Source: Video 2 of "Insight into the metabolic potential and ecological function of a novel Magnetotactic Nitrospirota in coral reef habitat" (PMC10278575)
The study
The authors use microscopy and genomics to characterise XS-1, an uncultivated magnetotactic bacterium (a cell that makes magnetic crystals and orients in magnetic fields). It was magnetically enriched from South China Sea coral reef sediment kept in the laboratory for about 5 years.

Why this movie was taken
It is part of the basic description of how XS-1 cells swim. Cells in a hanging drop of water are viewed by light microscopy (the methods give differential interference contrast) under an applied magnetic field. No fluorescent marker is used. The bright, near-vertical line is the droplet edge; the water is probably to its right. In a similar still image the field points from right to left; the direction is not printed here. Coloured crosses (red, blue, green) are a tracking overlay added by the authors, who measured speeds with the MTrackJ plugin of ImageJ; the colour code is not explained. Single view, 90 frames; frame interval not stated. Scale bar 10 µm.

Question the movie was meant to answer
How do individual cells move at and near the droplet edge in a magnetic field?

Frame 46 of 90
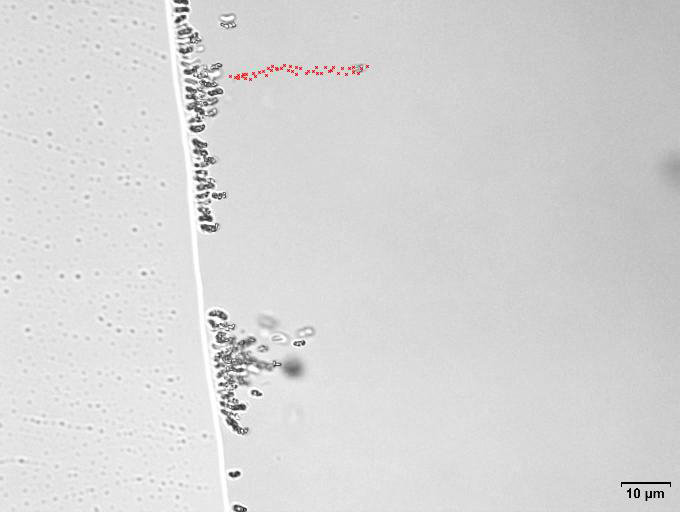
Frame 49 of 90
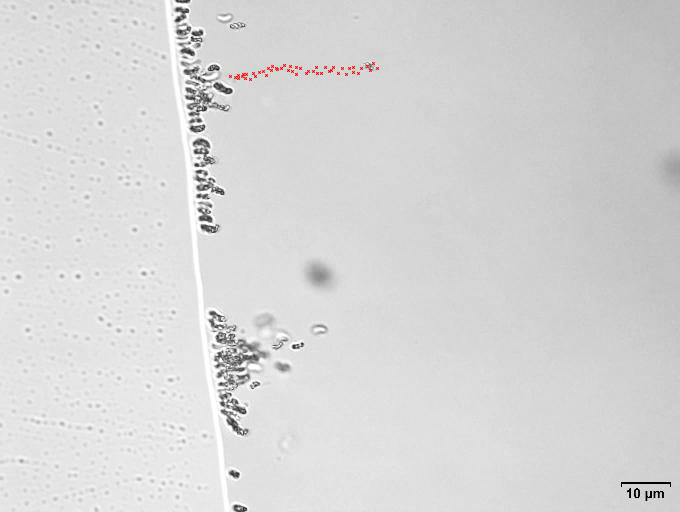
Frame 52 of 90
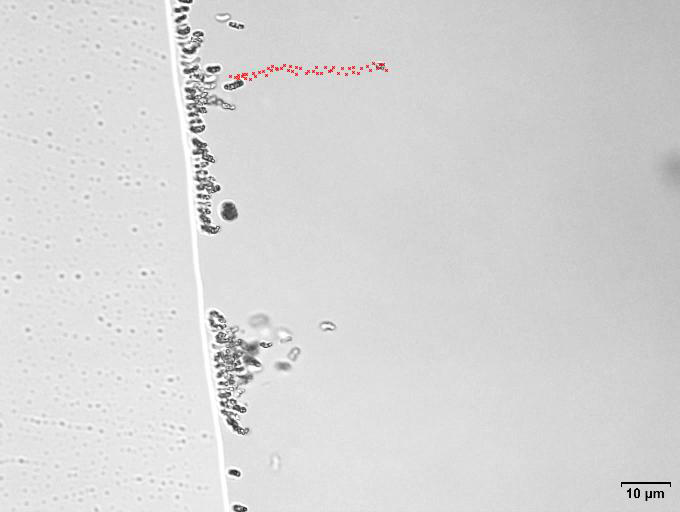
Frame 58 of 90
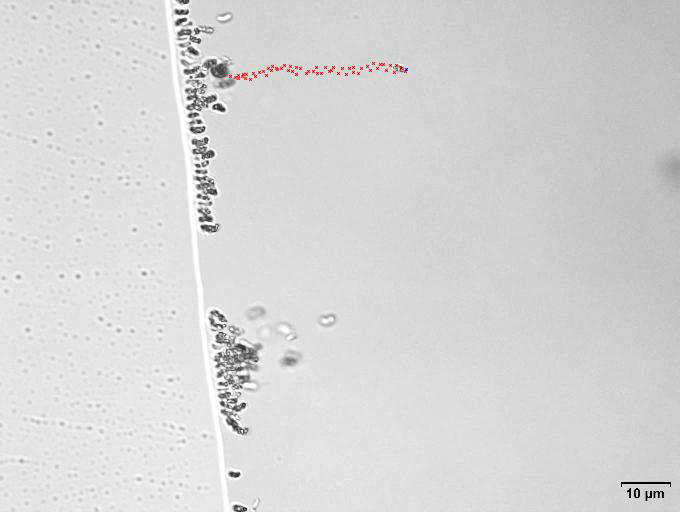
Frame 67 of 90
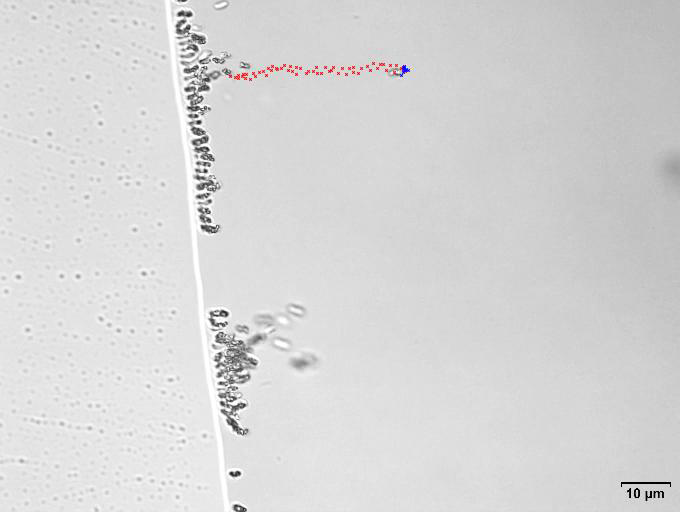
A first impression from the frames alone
Leading rod turns back, then reverses outward again before reaching the crowd and holds position. The notes cover the outward run and the return of about 6-7 µm to frame 67. The sheets then show a second reversal: the rod moves out about 5 µm by frame 74 and stays within about 1-2 µm to frame 90. Out and in legs have similar pace. The return was therefore aborted without contact, so a boundary is not needed to trigger reversal. An internal switching rhythm or a chemical cue could do this (inference). This is a second, apparently different cell from the pale shuttling one.

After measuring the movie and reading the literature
One returning magnetic bacterium turns back midway, then stops
One magnetic bacterium (1 of about 4 returns followed by eye) heading back to the crowd at the water's edge turned around about 9 µm from the nearest in-focus crowd cell, swam outward about 5 µm, and then drifted with the water instead of swimming.

What could not be tested comes first. The file holds no oxygen measurement, the flagellum is invisible, the frame interval is not stated, and there is one event. Cause is therefore open.

The event is real. The outermost rod beyond the mound can be followed in every frame from 43 to 90. It swims out, slows near frames 54-57, comes back 6.9 µm by frame 67, pauses for about two frames, swims out 4.9 µm in five frames, and then hardly moves to the end. The stage is still and no frame is repeated.

The two legs are the cell's own motion: a pale neighbour moved only -0.1 and +0.7 µm along the same axis. The rod also rocks while it travels and not while it stands, and this contrast survives matched blurring. Against it as a general rule, one other cell agrees and another moves with little rocking, so I use rocking only as support.

The 'hold' needs rewording. In frames 74-90 the rod and the neighbour drift together (correlation 0.93 and 0.82, relative displacement 0.3 µm per axis). The cell goes with the water; it does not keep a position. That its motor stopped is an inference.

The claim that no boundary is needed is the weak part. The nearest dark, in-focus crowd pixel was 9 µm away when the rod turned, but blurred fringe cells fill much of the space between, and one lies 3.6 µm away centre to centre. With a flagellum about four cell lengths long, contact cannot be excluded. An internal rhythm has no evidence from one cell.

How common is it? Of about four returns I followed by eye, one was broken off; the authors' tracked cell, a dark cell and probably a bright oval went back to the crowd. Most returns here thus fit the paper's scheme. Movie S1 shows one-way swims and cannot decide.

The source paper reports out, pause and return to the edge, n = 8; the passages and figures 1, 2 and 8 that I opened show no aborted return. Reversals in mid-water are known in other magnetotactic bacteria and are built into a run-pause-reverse model and into the escape model for multicellular forms. What remains is a small, well-measured exception to the paper's three-phase cycle: a new case of a known kind. Scoring returns over many cells, with air replaced by oil, would show whether chance, oxygen or contact sets the turn.

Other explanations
1. Touch or hydrodynamic encounter with fringe cells (about 0.25). For: cell A at 3.6 µm, blurred cells between rod and mound, flagellum about four cell lengths, about 10 µm. Against: nearest in-focus crowd pixel 9 µm away; A barely moves in x.
2. Bulk flow (under 0.05 for the legs; it does explain the hold). Against: A moves at most 0.73 µm in x while the leader moves 5-7 µm; neighbours D and E part in opposite directions at f70-74.
3. Identity swap (under 0.03). Against: visible in every frame. Elsewhere two bright ovals C and F cross at f79-82 and are told apart only by shape.
4. Stage drift or splice (under 0.01): excluded.
5. Blur fakes the loss of rocking (about 0.05). Against: contrast survives matched blurring. For: cell F shows little rocking while moving.

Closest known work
PMC10278575 (opened), nearest: same cells and movie; reports out-pause-return to the edge. Left as new: one return broken off in mid-water and followed by a second outward run.
PMC11480751 (opened): multicellular colonies shuttling at an air-water interface; two-state switching with a non-zero basal rate while swimming along the field, so a mid-return reversal is expected; replacing air with oil removed the jumps. Differs: colonies; no explicit aborted return in what I read.
PMC7175107 (opened): review; axial magnetotactic cells reverse often and spontaneously without turning; ping-pong motion also in large unicellular rods, after reaching the edge or an obstacle. Differs: other species, no aborted return in what I read.
PMC6941824 (opened): run-pause-reverse model. Differs: another species, band formation.
PMC8353452 (opened): Nitrospirae genomes with flagellar and chemotaxis genes; no swimming data in passages read.
PMC3906569 and PMC4077765: search hits, not opened.

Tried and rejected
Automatic trackers that jumped to the mound or neighbours: discarded. Mound edge from a check at f66-68: it measured the leader itself; replaced in a check. Flow as cause of the legs: rejected with neighbour A. Station-keeping in the hold: rejected, the leader drifts with A. Rocking as a general marker of swimming: holds in C, fails in F. Count of returns, by eye and not exhaustive: authors' cell, dark cell D and probably oval C complete theirs, the leader does not; no rate can be given. Comparison of the hold with the authors' marked pause (roughly 7 frames) is one cell against one. Speeds in µm/s: not given, frame interval unknown. S1 reversals: none, detector not validated there.

